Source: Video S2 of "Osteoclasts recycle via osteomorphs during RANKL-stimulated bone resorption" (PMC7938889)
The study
The authors use intravital two-photon microscopy through the tibia of living, anaesthetised mice to follow osteoclasts, the multinucleated cells that resorb bone, and test how RANKL signalling affects them.

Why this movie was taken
It is the baseline, labelled "Steady state OC dynamics" (OC, osteoclast), without added soluble RANKL. The mice are mixed bone marrow chimeras: irradiated recipients given marrow from two donors, one with LYSM-expressing myeloid cells red (tdTomato), the other with CSF1R-expressing cells green (GFP). A cell formed by fusion of cells from both donors carries both colours; red and green overlap looks yellow. A single panel is shown. According to the caption, the red and green view is followed by red only, then by software tracing of the cell processes, drawn as yellow lines, which are not a fluorescent signal. The printed clock is hh:mm:ss, from 00:00:00 to 01:41:00 in the frames seen; it may restart with each view. The exact frame interval is not given (20-90 s for the study). Scale bar 25 µm.

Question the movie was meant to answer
What do osteoclasts look like in living bone without stimulation, and what, if anything, changes in their shape, size and position over time?

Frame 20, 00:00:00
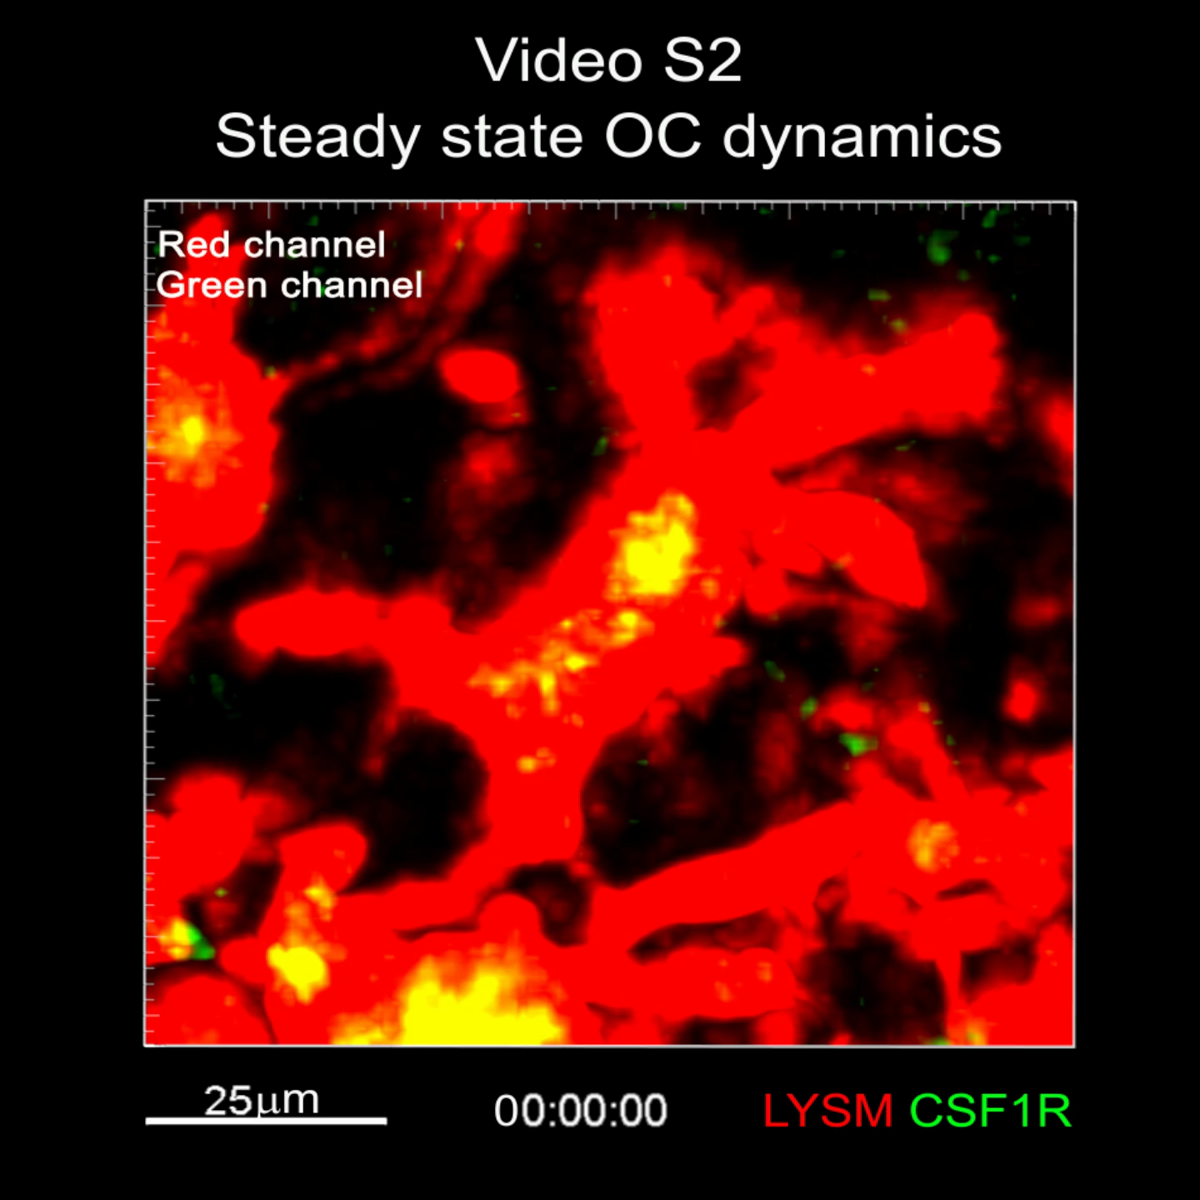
Osteoclasts form when myeloid precursors of the monocyte-macrophage lineage fuse on bone, driven by M-CSF acting through CSF1R and by RANKL acting through RANK. They are known to seal onto the mineral, then secrete acid and cathepsin K to dissolve it. The chimera makes their fusion history readable: LYSM-tdTomato comes from one donor and CSF1R-GFP from the other, so a cell carrying both has probably incorporated precursors from each. With no RANKL added, the movie asks whether such cells sit still, remodel their arms, move, or exchange material with neighbours.

At the start, the osteoclasts are already large and elaborately branched. The central one spreads about 80 µm, sending thick, blunt arms from an elongated body around dark spaces that probably hold unlabelled marrow cells or matrix. GFP overlaps tdTomato in patches along its body, supporting mixed-donor origin; the patchiness may reflect uneven GFP distribution, a weak signal, or GFP from a cell above or below. Several neighbours also carry both labels. Arms appear to join adjacent cells into a network, but the movie is a maximum intensity projection, flattening a whole stack into one view, and its tdTomato is saturated, so contact, overlap and cytoplasmic continuity cannot be separated. A compact, oval LYSM-positive cell nearby, about 8 µm long, is probably a single myeloid cell. One frame cannot show whether any of this is moving.

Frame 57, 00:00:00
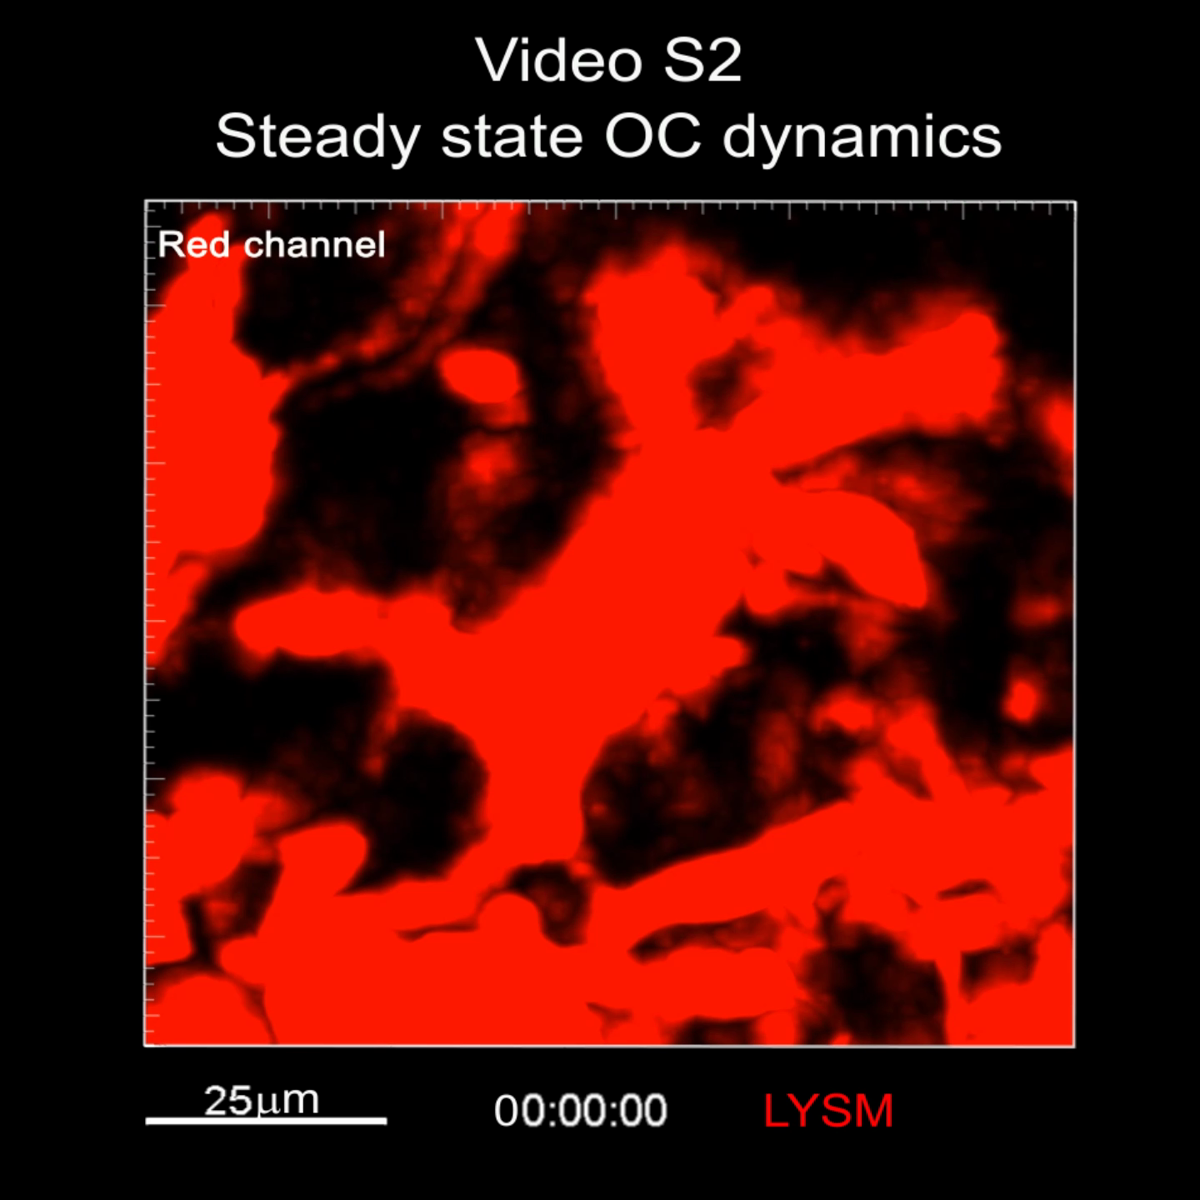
No biological time passes here: the clock still reads 00:00:00 and the same cells hold the same outlines. CSF1R-GFP has been left out of the view, so its disappearance is not a loss of expression or of donor material.

With LYSM-tdTomato alone, the central osteoclast's body and arms appear as one uninterrupted expanse, including where GFP overlapped. That is what a shared cytoplasm would give, since a soluble reporter spreads throughout a fused cell whichever donor nucleus makes it. It does not prove fusion, because saturated signal would also hide a GFP-positive cell lying above or below.

The tdTomato outline is the useful baseline for behaviour: arms extending, retracting or breaking contact should change its edges and the dark spaces between cells. Movement inside the saturated bodies, such as nuclei or vesicles shifting, would remain invisible.

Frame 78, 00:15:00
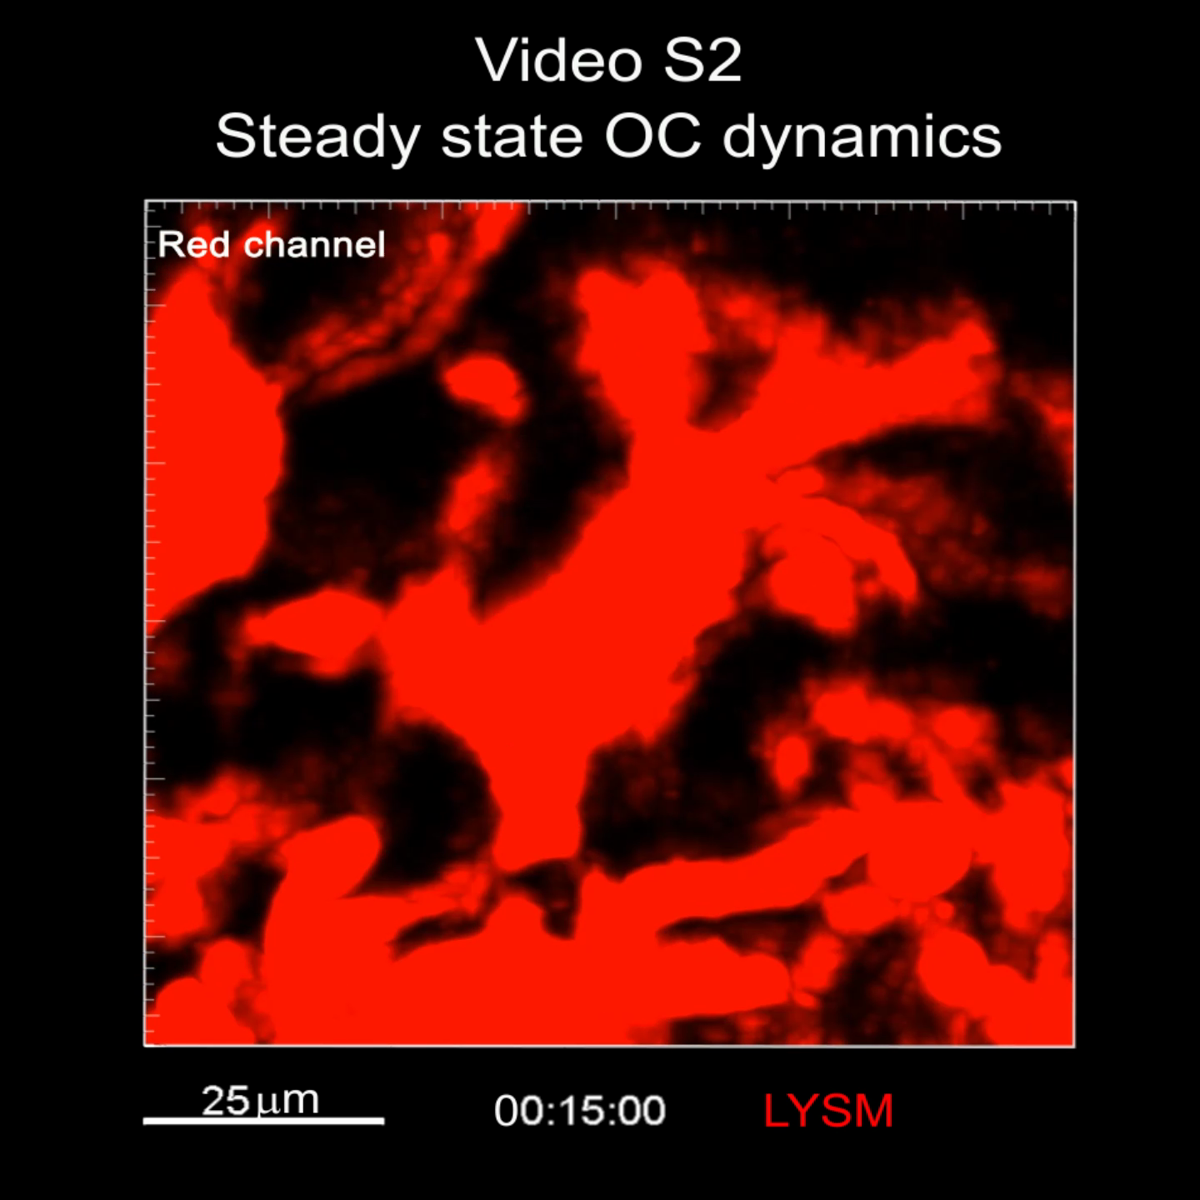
The central osteoclast holds its ground while remodelling its edges. Over 15 minutes its elongated body and main arms keep their places, but the curved arm slims from roughly 8 to 4 µm by 00:12, the base of one side arm narrows to a neck, a small protrusion rises from the body beside it, and the flank facing the round cells draws back. The lower arm's bridge to the neighbouring network also fades to a dim, patchy strand. This probably reflects actin turnover and local contractility, with adhesion through integrins such as αvβ3 keeping the body in place. Total LYSM-positive area in the field falls by less than 5%, too little for a general loss of signal to explain an arm halving in width. Whether the cell is resorbing bone cannot be told here.

Small LYSM-positive cells, about 5-7 µm across, behave differently: one arrives at the edge of the field, lingers for several minutes, then is no longer distinct, while others shift beside the network, and by 00:15 a rounded mass lies under the curved arm. They are probably neutrophils or monocytes, the main LYSM-expressing cells of marrow (PMC3625565). The compact oval cell stays put, changing only its outline.

The side arm stays broadly joined to the body, so its neck is not evidence of fission.

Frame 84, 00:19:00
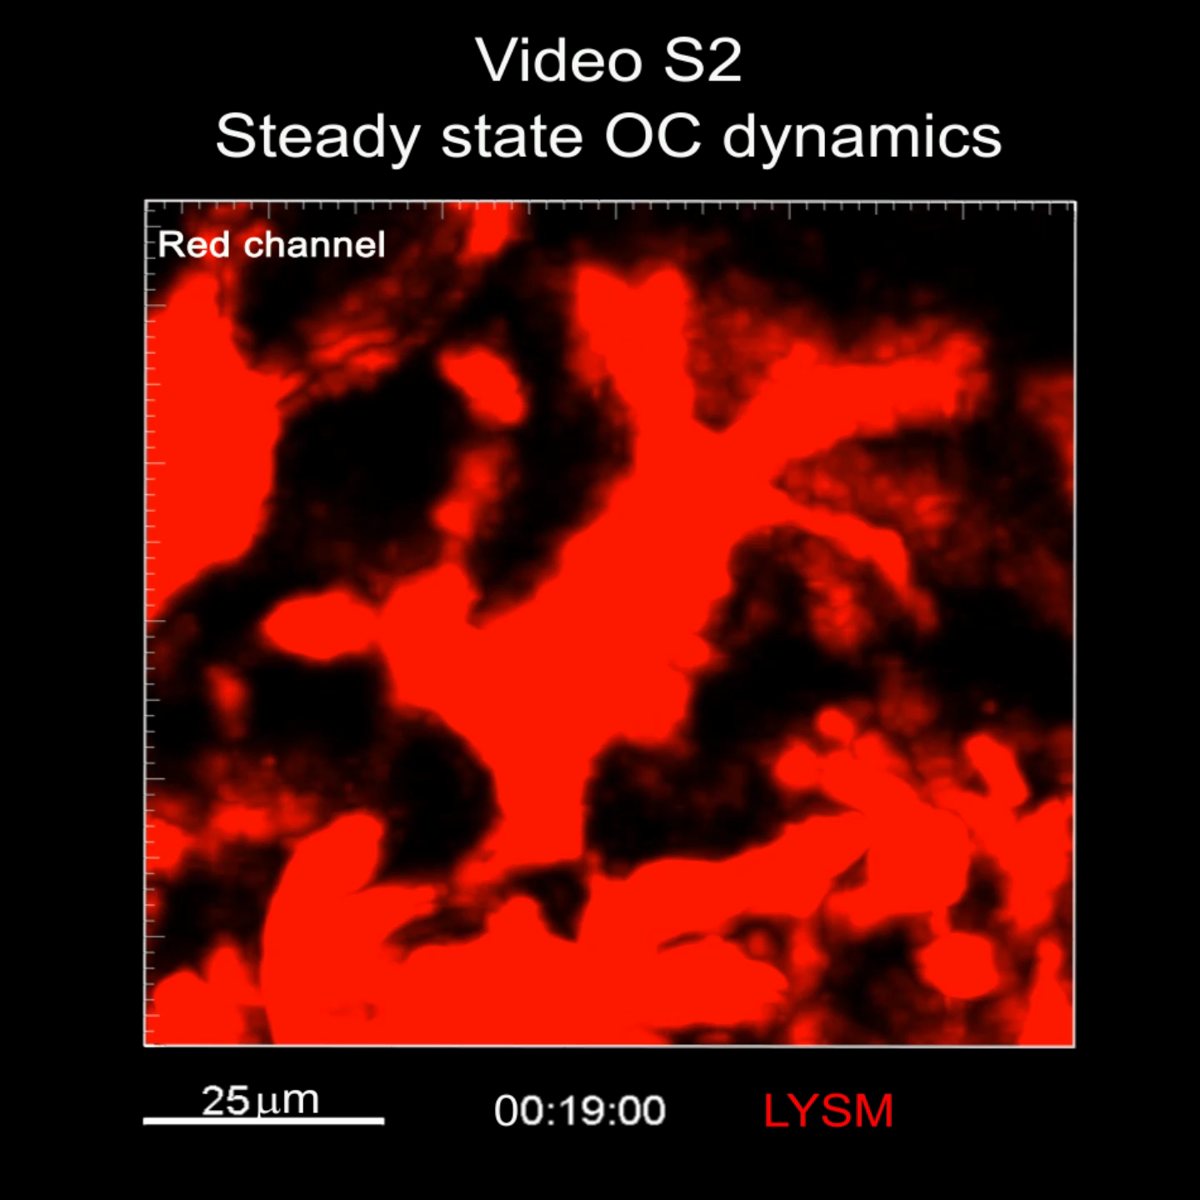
The central osteoclast keeps its body and main arms anchored while smaller myeloid cells come and go around it. Over these four minutes, its curved arm stays attached and about the same length, and the side arm with the neck remains joined to the body, so the neck has not progressed to separation. The tip of that side arm draws in by roughly 2-3 µm, a small change that probably reflects local actin remodelling.

The LYSM-positive material tucked under the curved arm changes faster: a mass about 9 µm across resolves into smaller rounded parts within a minute, then shrinks and dims, leaving granular signal and a wider gap beside the osteoclast. These are probably mobile neutrophils or monocytes moving away, sideways or beyond the imaged depth. Fusion or engulfment is not shown, since no cell can be followed into the osteoclast. Beside the lower network, other small cells rearrange, and one is now elongated, as a crawling leukocyte would be.

The band beyond the oval cell dims too, so a drift of the imaged volume may contribute to the last changes.

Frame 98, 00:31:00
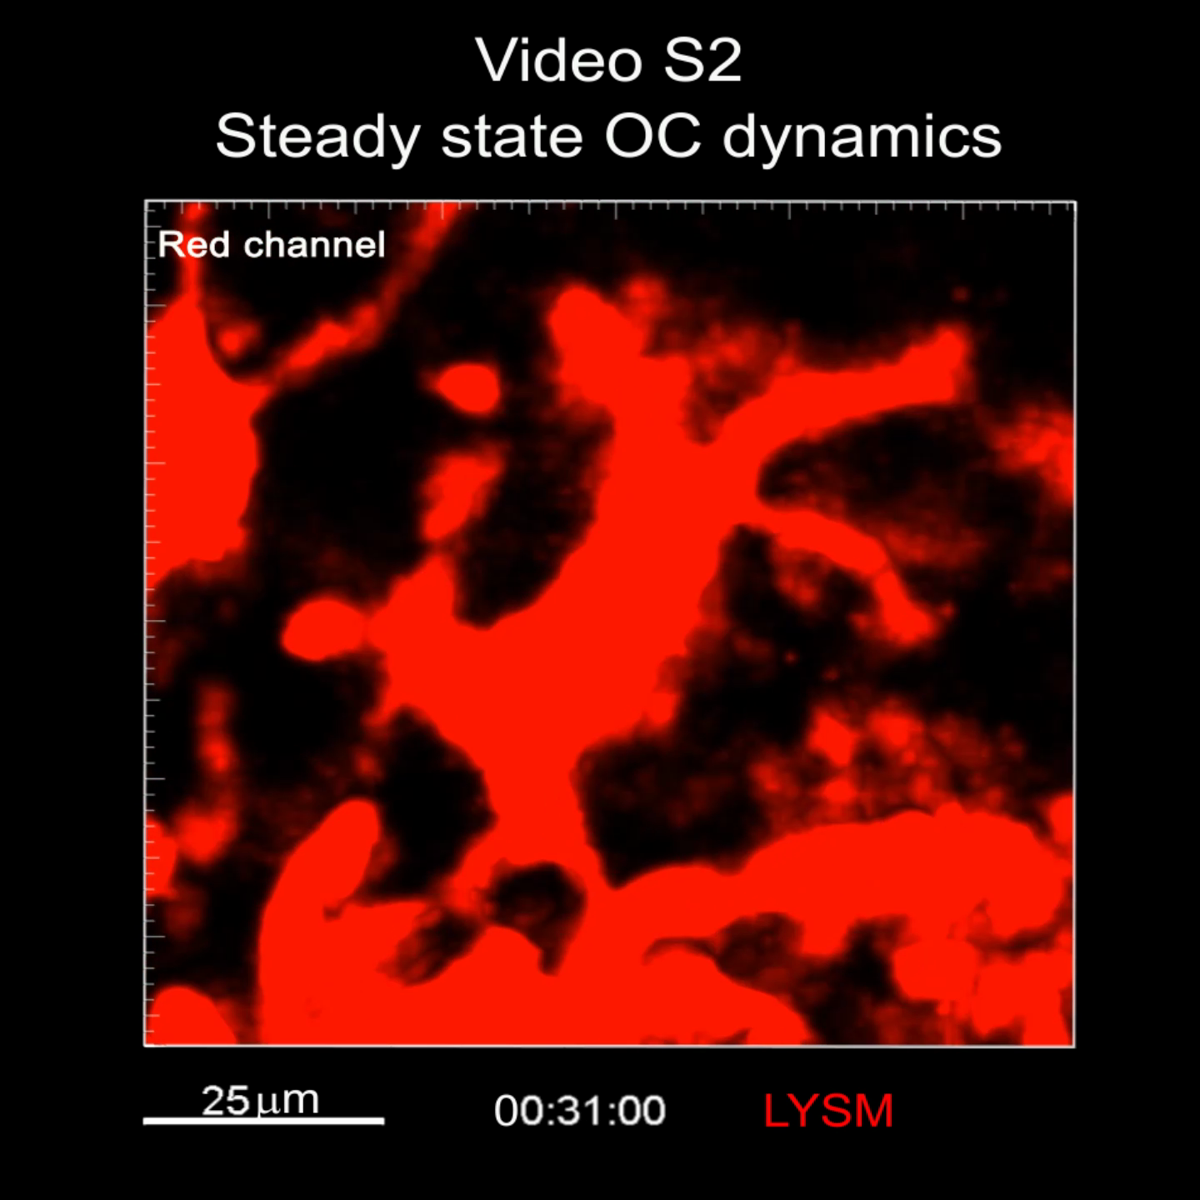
The central osteoclast still holds its position over these 12 minutes, while its arms keep changing at their ends and attachments. The side arm shortens by a further 2 µm or so to a small knob on its narrow neck, but remains joined. The lower arm's strand to the neighbouring network dims around 00:23-00:26, brightens at 00:28 and dims again at 00:30, so its fading is intermittent rather than a lasting loss of contact. The curved arm looks almost cut off from the body at 00:24-00:25, then continuous again by 00:27. Its base probably thinned or slipped beyond the imaged depth; breakage and re-fusion is less likely.

Small LYSM-positive cells remain the fastest actors. Those above the lower network separate, cluster and separate again within minutes, as crawling neutrophils or monocytes would, without any being seen to enter an osteoclast.

Between 00:30 and 00:31, the whole view moves sideways by about 1 µm in one step and unrelated outlines change together. The imaged volume was probably repositioned or the tissue shifted, which would explain much of the forked arm's lost lobe, the slimmer body, the brighter lower strand and the lower network's smoother band.

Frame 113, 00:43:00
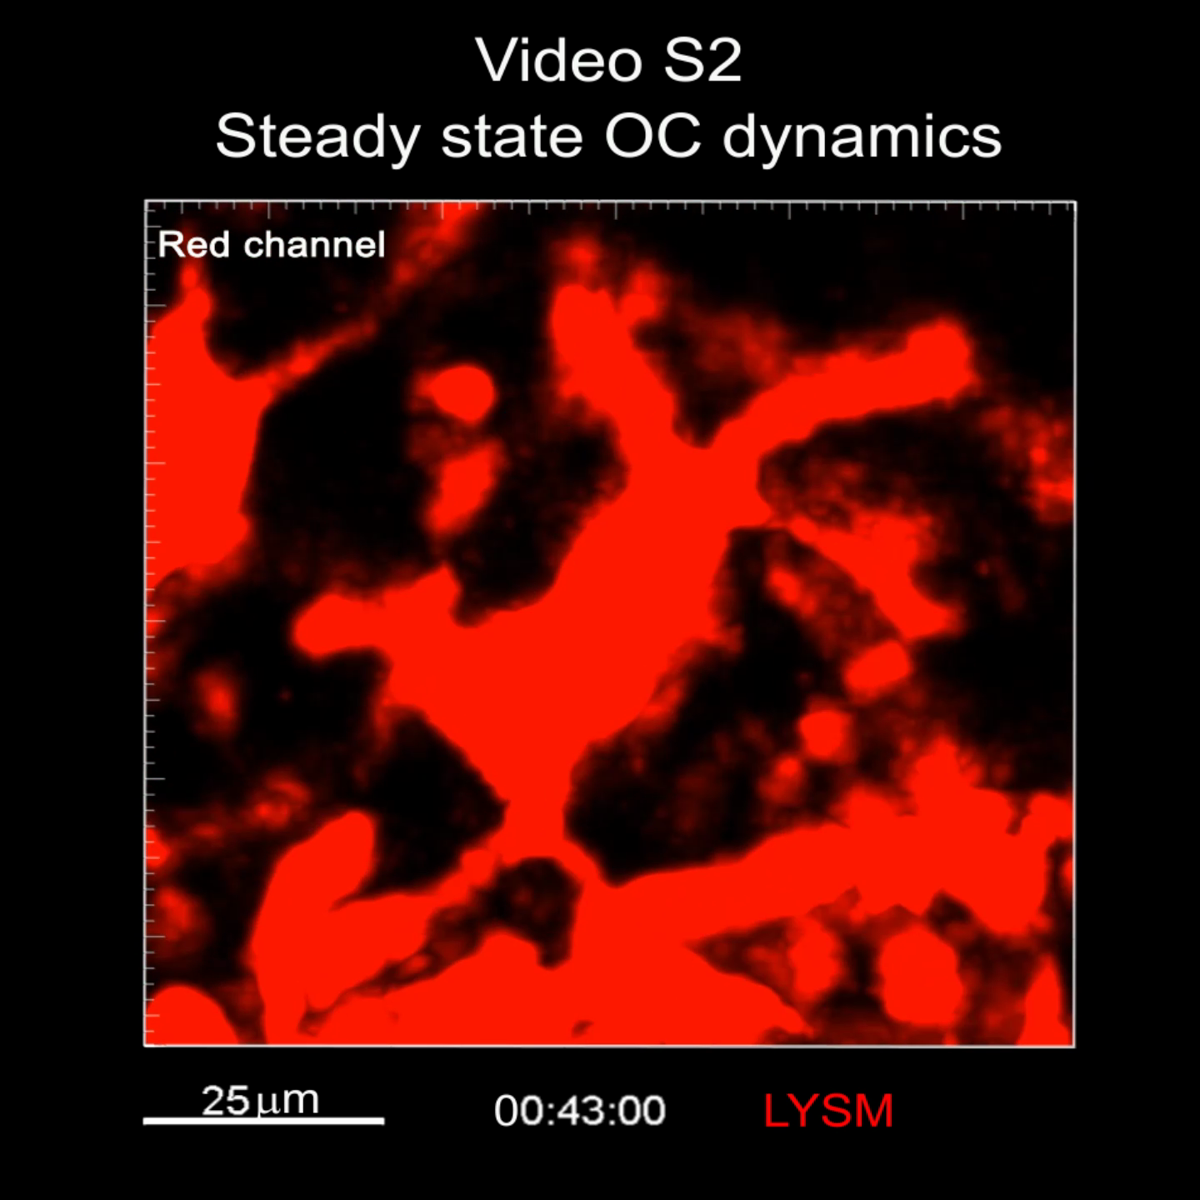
The central osteoclast stays anchored over these 12 minutes while redistributing its edges. The side arm's narrow neck fills out, mostly after 00:36, so its knob becomes the end of a broader, blunt arm. This argues against a pinch leading to fission; cytoplasm probably flowed back as local contraction eased. Meanwhile the stem of the lower arm slims from roughly 9 to 6 µm but keeps its apparent connection to the network. One arm thickens as another thins, which fits local cytoskeletal control better than a uniform depth shift, though tilt could contribute.

Small LYSM-positive cells, about 5 µm across, keep regrouping above the lower network, and by 00:43 one lies just below the curved arm. Material along that arm's outer side broadens it, probably adjacent myeloid cells; no cell is seen fusing.

A rounded profile about 9 µm across beneath the network merges with its surroundings at 00:35, then is distinct from 00:36. It could be a neighbouring cell or an arm in cross-section, so this does not establish osteoclast division.

